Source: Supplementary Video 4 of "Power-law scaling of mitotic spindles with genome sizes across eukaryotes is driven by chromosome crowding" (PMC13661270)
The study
The authors ask what sets the dimensions of the metaphase spindle and metaphase plate, using comparisons between species, a physical model, and acute perturbations of human cells.

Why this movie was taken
It tests the roles of microtubules and of forces from the cytoplasm. Live diploid human RPE1 cells in metaphase were treated on the microscope stage; MG-132 (proteasome inhibitor) was added about 1 h before imaging. Panels, left to right as labelled: control (DMSO), 1 µM nocodazole (depolymerises microtubules), hypotonic and hypertonic medium. The written caption gives the last two in the opposite order, so their identity is slightly uncertain. Coloured dots are CENP-A–GFP (centromeres) and centrin–GFP (centrioles), with colour showing depth, not identity. SPY650-DNA labels DNA (cyan in the caption, grey-white in the frames). Maximum projections of the whole z stack, every 30 s; clock apparently min:s, 00:00 to 09:30. Scale bar 5 µm. The rightmost panel is blank in the last frame.

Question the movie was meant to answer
Do the length and width of the spindle and the metaphase plate change after each treatment, and if so, how and when?

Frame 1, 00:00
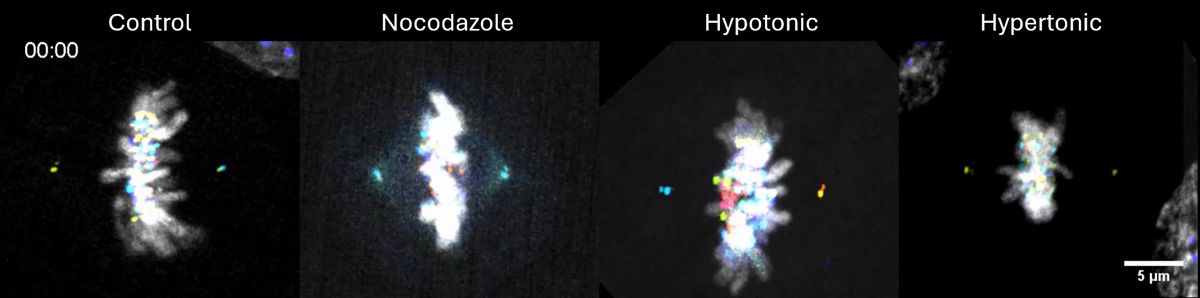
Each of these four RPE1 cells holds its chromosomes at metaphase, with sister centromeres (CENP-A) gathered at the equator and centrin-marked centrioles at two opposite poles. The microtubules are unlabelled. In metaphase spindles generally, kinetochore fibres pull sister centromeres toward opposite poles, cohesin resists, and motors, crosslinkers and tubulin turnover balance spindle length. Chromosome arms are also pushed outward by chromokinesins and crowded by the surrounding cytoplasm. MG-132 blocks securin and cyclin B destruction, so these cells should stay in metaphase while the forces change: nocodazole removes microtubules, and osmotic shifts change water content, crowding and probably cell volume.

All four cells are bipolar and aligned. The nocodazole-treated spindle still keeps its poles apart, and a faint glow, probably diffuse GFP held in the spindle, outlines its two half-spindles. If the scale bar applies to every panel, the poles lie about 14.5 µm apart in control, 11 in nocodazole, 13.5 in hypotonic and 13 in hypertonic; the hypotonic poles sit at different depths, so that spindle is tilted and slightly longer than it looks. Arms splay from the control and hypotonic plates, which span roughly 15–16 µm, whereas the hypertonic plate is compact, near 9.5 µm. That compaction would fit water loss already under way and the printed label, but with one cell each and no pre-treatment frame, natural variation could explain it. Each cell's own change over time is therefore the better test.

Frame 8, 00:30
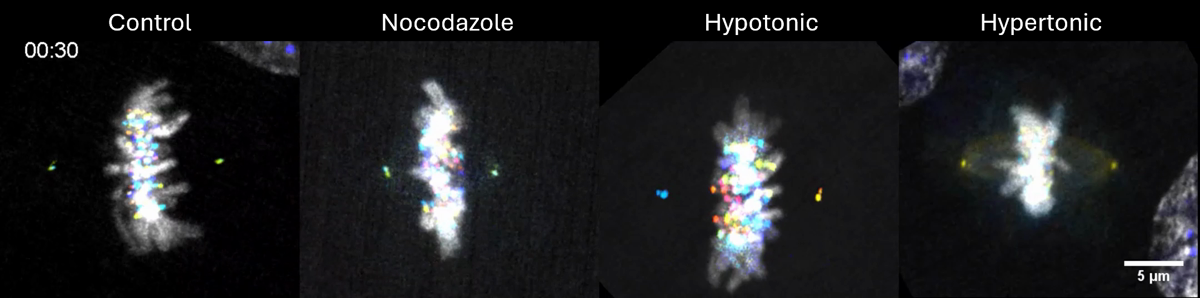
The nocodazole-treated spindle is already shortening: its centriole pairs move from about 11 to 9.3 µm apart within one 30 s interval, while its centromeres stay gathered at the equator. The faint glow that outlined its half-spindles fades by more than half at an unchanged background, more than its centrioles dim, so spindle microtubules are probably already being lost, although part of the fall may be display scaling. Nocodazole sequesters tubulin dimers, so microtubules that lose subunits can no longer regrow. In HeLa cells, non-kinetochore microtubules last about 16 s and kinetochore microtubules nearly 3 min (PMC9398449). Probably the antiparallel microtubules that push the poles apart are going first, while shrinking kinetochore fibres still tether the poles to the chromosomes and draw them inward. The plate has not shrunk with the spindle and may be slightly longer, about 14 to 15 µm, although the display contrast also changed.

Pole spacing is steady in the control (about 14.5 µm), hypotonic (13.5) and hypertonic (13) cells, and the hypertonic plate stays near 9.5 µm. The spindle-shaped haze newly visible in the hypertonic cell, probably diffuse GFP, appears as the whole panel brightens, so it is weak evidence of a crowding response.

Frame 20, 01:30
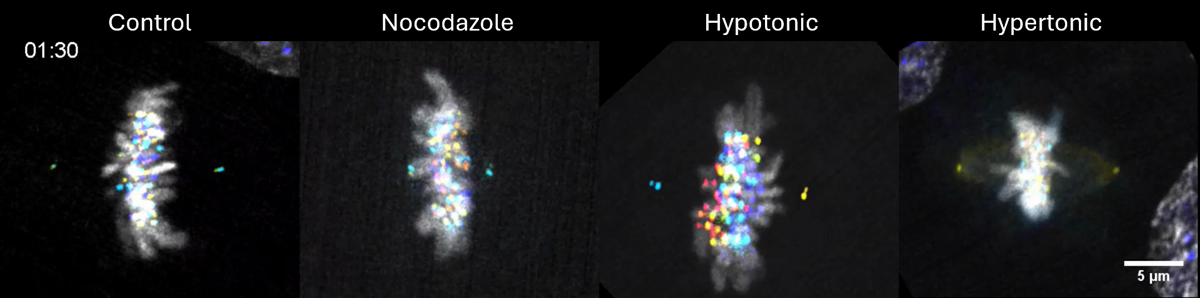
The nocodazole-treated spindle keeps collapsing along its axis: pole spacing falls from about 9.3 to 7.9 and then 6.9 µm, losing slightly less per 30 s than in the first interval. One centriole pair moves in more than the other and now sits at the chromatin's edge. With the poles this close, kinetochore fibres must have shortened too, at least on the nearer side, unless they have bent or detached. The centromeres still line up at the equator, and the plate remains about 16 µm long with splayed arms, so plate length is not simply scaling with pole spacing. The arms may be held apart by their own bulk and contacts.

Control stays near 14.4 µm. The hypotonic cell's poles draw closer, from about 13.4 to 12.6 µm. Its poles already lay at different depths, and centromere depth is now clearly graded across its plate, so this spindle is tilted; but the depth gap between its poles has not grown, so tipping does not explain the change and the spindle is probably beginning to shorten. The hypertonic spindle lengthens slightly, from about 12.9 to 13.5 µm, with its plate still compact.

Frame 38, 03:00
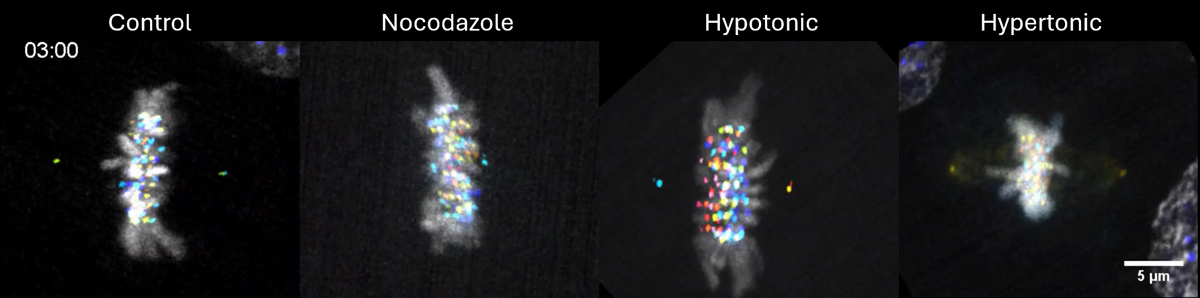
The nocodazole-treated spindle is close to full collapse, but more slowly than before: pole spacing drops to about 5.6 and then 5 µm, after which one centriole pair can no longer be told apart from the centromeres. Its plate still spans about 16 µm, so plate length does not need an extended spindle, at least over minutes.

Both osmotic cells now show trends. The hypotonic spindle shortens steadily, from about 12.6 to 11.2 µm, while the depth gap between its poles stays about the same, so this is real shortening rather than tipping. Its centromere band narrows along the axis without becoming shorter along the plate. The hypertonic spindle lengthens steadily, from about 13.5 to 14.6 µm, around a plate still about 9 µm long.

Probably water gain dilutes tubulin and spindle regulators while water loss concentrates them. In mouse embryonic stem cells, diluting the cytoplasm with hypo-osmotic medium strengthens microtubule nucleation at centrosomes at the expense of the spindle bulk and shrinks the spindle, and concentrating the cytoplasm of differentiating cells restores a larger one (PMC12173940). Altered crowding or cortical pulling could also contribute here. Control stays near 14.4 µm, so these trends are not simple time effects.

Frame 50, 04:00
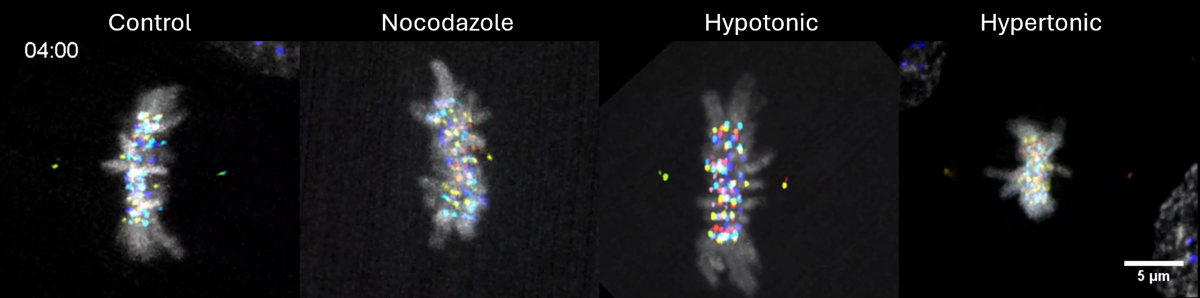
Water gain and water loss keep driving the two spindles apart: hypotonic pole spacing falls from about 11 to 10 µm, while hypertonic spacing rises from 14.5 to about 15.4 µm, overtaking the steady control (about 14 µm). The hypotonic poles, and the centromeres across the plate, now differ less in depth, so the spindle is probably levelling; tilt therefore cannot explain its shortening. If the labels are right, spindle length opposes the expected change in cell volume, which argues against simple stretching or squeezing and fits altered tubulin concentration or crowding.

Neither plate follows its spindle: the hypertonic plate stays near 9 µm and the hypotonic centromere band near 10 µm long, although hypotonic arms now reach about 18 µm. The hypertonic haze vanishes as the whole panel darkens, so it does not show spindle loss.

The nocodazole-treated chromosomes remain a plate about 16 µm long, with one centriole pair at their edge, probably held by residual kinetochore fibres or simply slow to disperse.

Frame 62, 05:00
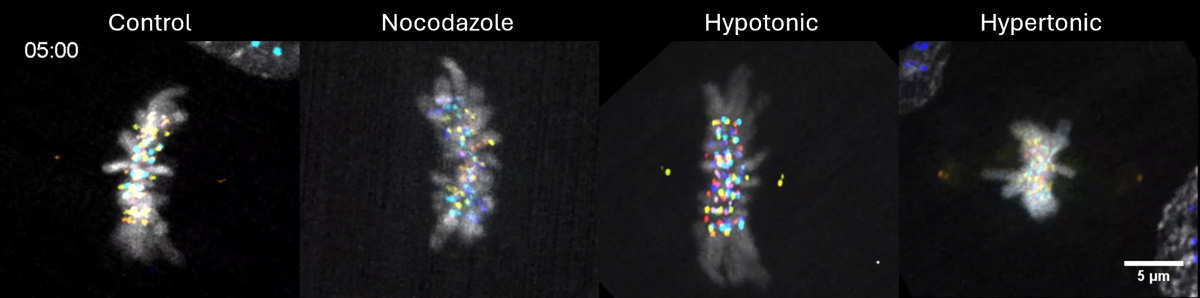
The hypertonic spindle elongates slightly faster than before, from about 15.7 to 17 µm in one minute, while the hypotonic spindle slows, shortening only from about 10.3 to 9.7 µm. Control stays near 14.4 µm. The hypertonic chromosomes remain roughly midway between the poles, so this is not anaphase: if kinetochore fibres still span each half-spindle, they must be gaining tubulin overall as the poles separate. Their hypotonic counterparts must be losing it, and may be nearing a new balance. Altered tubulin concentration remains a guess. The plates still do not mirror spindle length: hypertonic chromatin spans about 8.5 µm and hypotonic chromatin about 18 µm.

Without an extended spindle, the nocodazole-treated chromosomes still span about 16 µm, but their mass has thickened along the old spindle axis, from about 4 µm at 01:30 to about 5 µm now, as arms splay poleward. The control plate does not thicken. The centromere band bows, yet its centromeres scatter no more about the bowed line than a minute ago, so arms rather than centromeres are spreading. The visible centriole pair slides about 1 µm along the chromatin edge, and a short row of CENP-A spots leading to it swings round. Residual microtubules probably tether some kinetochores there, although chance overlap in projection is possible.

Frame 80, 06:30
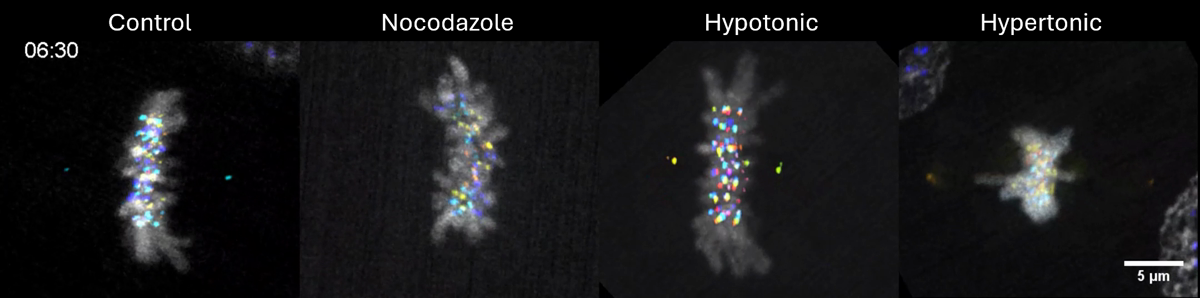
The osmotic spindles are still moving away from their starting lengths. The hypertonic spindle lengthens by about 2 µm, from 17 to 19 µm, with its compact chromatin still about midway between the poles and about 8.3 µm long. Each half-spindle therefore grows about 0.65 µm per minute, roughly half the 1.2 µm per minute at which tubulin moves poleward in RPE1 kinetochore fibres (PMC9364240). Kinetochore fibres could reach that rate if tubulin keeps adding at kinetochores at the usual speed while loss at the poles falls by about half, but this is a guess. One chromosome arm stretches further toward a pole, its tip moving from about 4.8 to 5.3 µm from the plate's centre, perhaps drawn or pushed along the growing half-spindle.

The hypotonic spindle shortens from about 9.7 to 9 µm with its poles at similar depths, a little more slowly than before. Its centromere band stays near 10 µm long and tightens along the axis.

The nocodazole-treated chromosomes stay a bowed plate about 16 µm long, with the centriole pair barely moving and now overlapping chromatin. With no further thickening, arm bulk and contacts probably help hold them. Control stays near 14 µm; its centromeres and centrioles change depth together, suggesting refocusing or drift.

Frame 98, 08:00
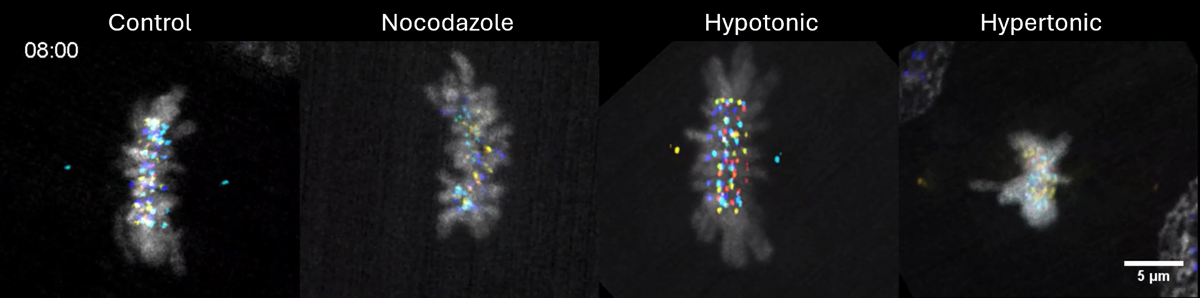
The hypertonic spindle still lengthens, from about 19 to 20.2 µm, at about two-thirds of its previous rate, so each half-spindle gains near 0.4 µm per minute. If its kinetochore fibres still span that distance, tubulin gain and loss are moving slowly back toward balance. Its chromosomes remain compact, about 8.3 µm long, and about midway between the poles, and the arm pointing poleward now reaches about 5.7 µm from the plate's centre.

The hypotonic spindle shortens only gradually, from about 9 to 8.7 µm. From 07:30 one pole lies at a clearly different depth from the other, and centromere depth becomes graded across the plate in the opposite sense from the start of the movie. The spindle is therefore tipping past level, and foreshortening could account for much of the remaining loss; its true length may already be nearly constant. Its sister centromeres stand out as two columns around 07:00, along a band still about 10 µm long, suggesting that kinetochore fibres keep tension across them; by 08:00 the columns spread into depth-graded rows and the chromatin looks broader, as tipping would produce.

The nocodazole-treated plate stays bowed and about 16 µm long. Control stays near 13.7 µm; its brief depth shift at 07:30 reverses, supporting refocusing.

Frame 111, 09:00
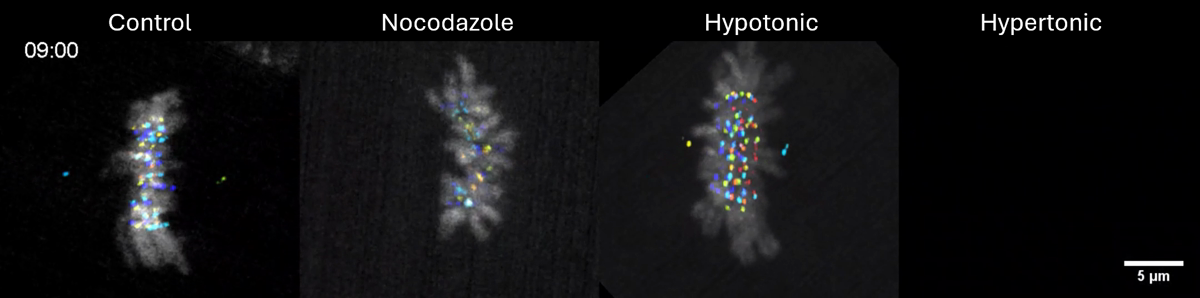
The hypertonic spindle has not settled when its recording ends: its poles move from about 20.2 to 20.7 µm apart between 08:00 and 08:30, about as fast as in the preceding minute, and its panel is then blank. Its chromatin stays near 8.3 µm long, merged into a dense mass with one arm pointing poleward. In other cells acute hyperosmotic stress makes mitotic chromosomes collapse into a gel-like mass (PMC6973338), which probably explains the small plate independently of spindle length. The projected chromatin area has barely changed since 00:30, however, so any such collapse mostly happened before then.

The hypotonic spindle looks shorter, from about 8.7 to 8.2 µm, but its poles differ clearly in depth. Its chromatin broadens along the axis, from about 5 to 6 µm, and its centromeres spread into several depth-graded rows while the band keeps its length of about 10 µm. The plate is therefore tipped in depth, and foreshortening, rather than renewed shortening or lost kinetochore tension, probably explains most of these changes.

One control pole changes depth while spacing stays near 13.7 µm, probably ordinary spindle rocking. The nocodazole-treated plate remains bowed and about 16 µm long, still without visible dispersal.

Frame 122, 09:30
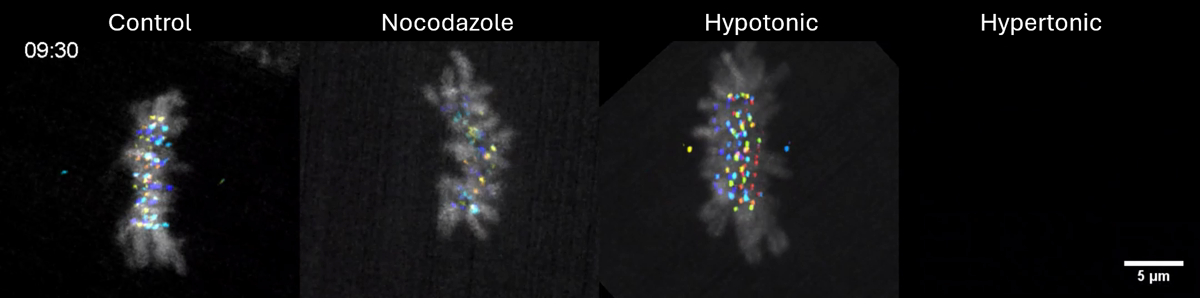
The three cells still recorded hold the states their treatments produced, and none enters anaphase. The hypotonic spindle keeps its poles about 8.2 µm apart, against 8.1 µm 30 s earlier, and its centromere band stays near 9.5 µm long. Its axis swings by a few degrees and one pole changes depth, which supports slight rotation at a nearly stable, shorter length. Tubulin gain and loss in its kinetochore fibres are therefore probably close to balanced again.

In the control, centromeres shift within the plate while pole spacing stays near 13.5 µm. This fits the kinetochore oscillations and rocking known in human metaphase cells, though individual pairs cannot be tracked at this interval.

The nocodazole-treated plate remains bowed and nearly 16 µm long. Over the movie, pole spacing fell with nocodazole and hypotonic medium and rose with hypertonic medium, without proportional changes in plate length. With one cell per condition, this suggests separate controls over spindle and plate but does not identify them.

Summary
The metaphase spindle holds its poles apart through motors, crosslinkers and tubulin turnover, while kinetochore fibres keep sister centromeres at the equator. These roles come from other work, because microtubules are unlabelled here. The control keeps its poles about 13.6–14.5 µm apart throughout. In nocodazole, the spindle collapses first: spacing falls from about 11 to 6.9 µm by 01:30 and about 5 µm by 02:30, after which one centriole pair is lost among the centromeres. Its chromosomes persist as a thickened, bowed plate. The hypotonic spindle shortens from about 13.4 to 9.7 µm by 05:00 and 9 µm by 06:30; it then tips in depth, which probably explains most of the later fall to 8.2–8.4 µm. The hypertonic spindle lengthens from about 12.8 to 17 µm by 05:00 and 20.7 µm at 08:30, slower than at its peak but still growing when its recording ends, without anaphase. Slow, opposite drifts suggest that water loss or gain shifts tubulin balance, through concentration or crowding, but neither was measured. Plate length never follows pole spacing proportionally.

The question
Partly. Spindle length changes clearly: nocodazole shortens it mostly within 90 s (00:00–01:30), while the osmotic changes build over minutes (compare 00:00, 05:00 and 08:00). Spindle width cannot be measured without a microtubule marker. The nocodazole plate spans about 14 µm initially, partly a display effect, and 16 µm from 01:30, and thickens along the axis from about 4 to 5 µm by 05:00. Hypotonic chromatin extends from about 16 to 18 µm by 02:00 and 19 µm later. Its width along the axis narrows and then broadens again as the spindle tips through level, so that width is mainly a viewing effect. Hypertonic chromatin shortens slightly, from about 9.5 to 8.3 µm, but its projected area barely changes as it thickens and one arm extends poleward. Single cells, no pre-treatment frames and conflicting labels limit this. Compact chromatin favours the printed labels, as does work in mouse stem cells, where hypo-osmotic dilution shrinks spindles and concentrating the cytoplasm of differentiating cells enlarges them (PMC12173940).

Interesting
First, the hypertonic half-spindles grow about 0.65 µm per minute around 05:00–06:30, roughly half the poleward flux known for RPE1 kinetochore fibres (1.2 µm per minute, PMC9364240). Kinetochore fibres may keep adding tubulin while pole loss falls by about half. The rate is fairly sure, the mechanism a guess. Photoactivated tubulin would measure flux, and KIF2A depletion would test pole loss.

Second, hypotonic arms reach further outward while the centromere band stays near 10 µm, so kinetochore attachments may set centromere spread and chromatin swelling or chromokinesins arm reach. I am moderately sure of the difference, less of its cause. Kid and KIF4A depletion under hypotonic medium, with chromatin volume measured, would separate these.

Third, the nocodazole plate stays together for over six minutes after collapse, with a centriole pair at its edge and, at 05:00, a CENP-A row leading to it. Its arms splay while its centromeres stay in a bowed line. Residual kinetochore fibres or chromosome contacts could hold it; I cannot tell which. Imaging tubulin, adding cold treatment and depleting Ki-67 would help.

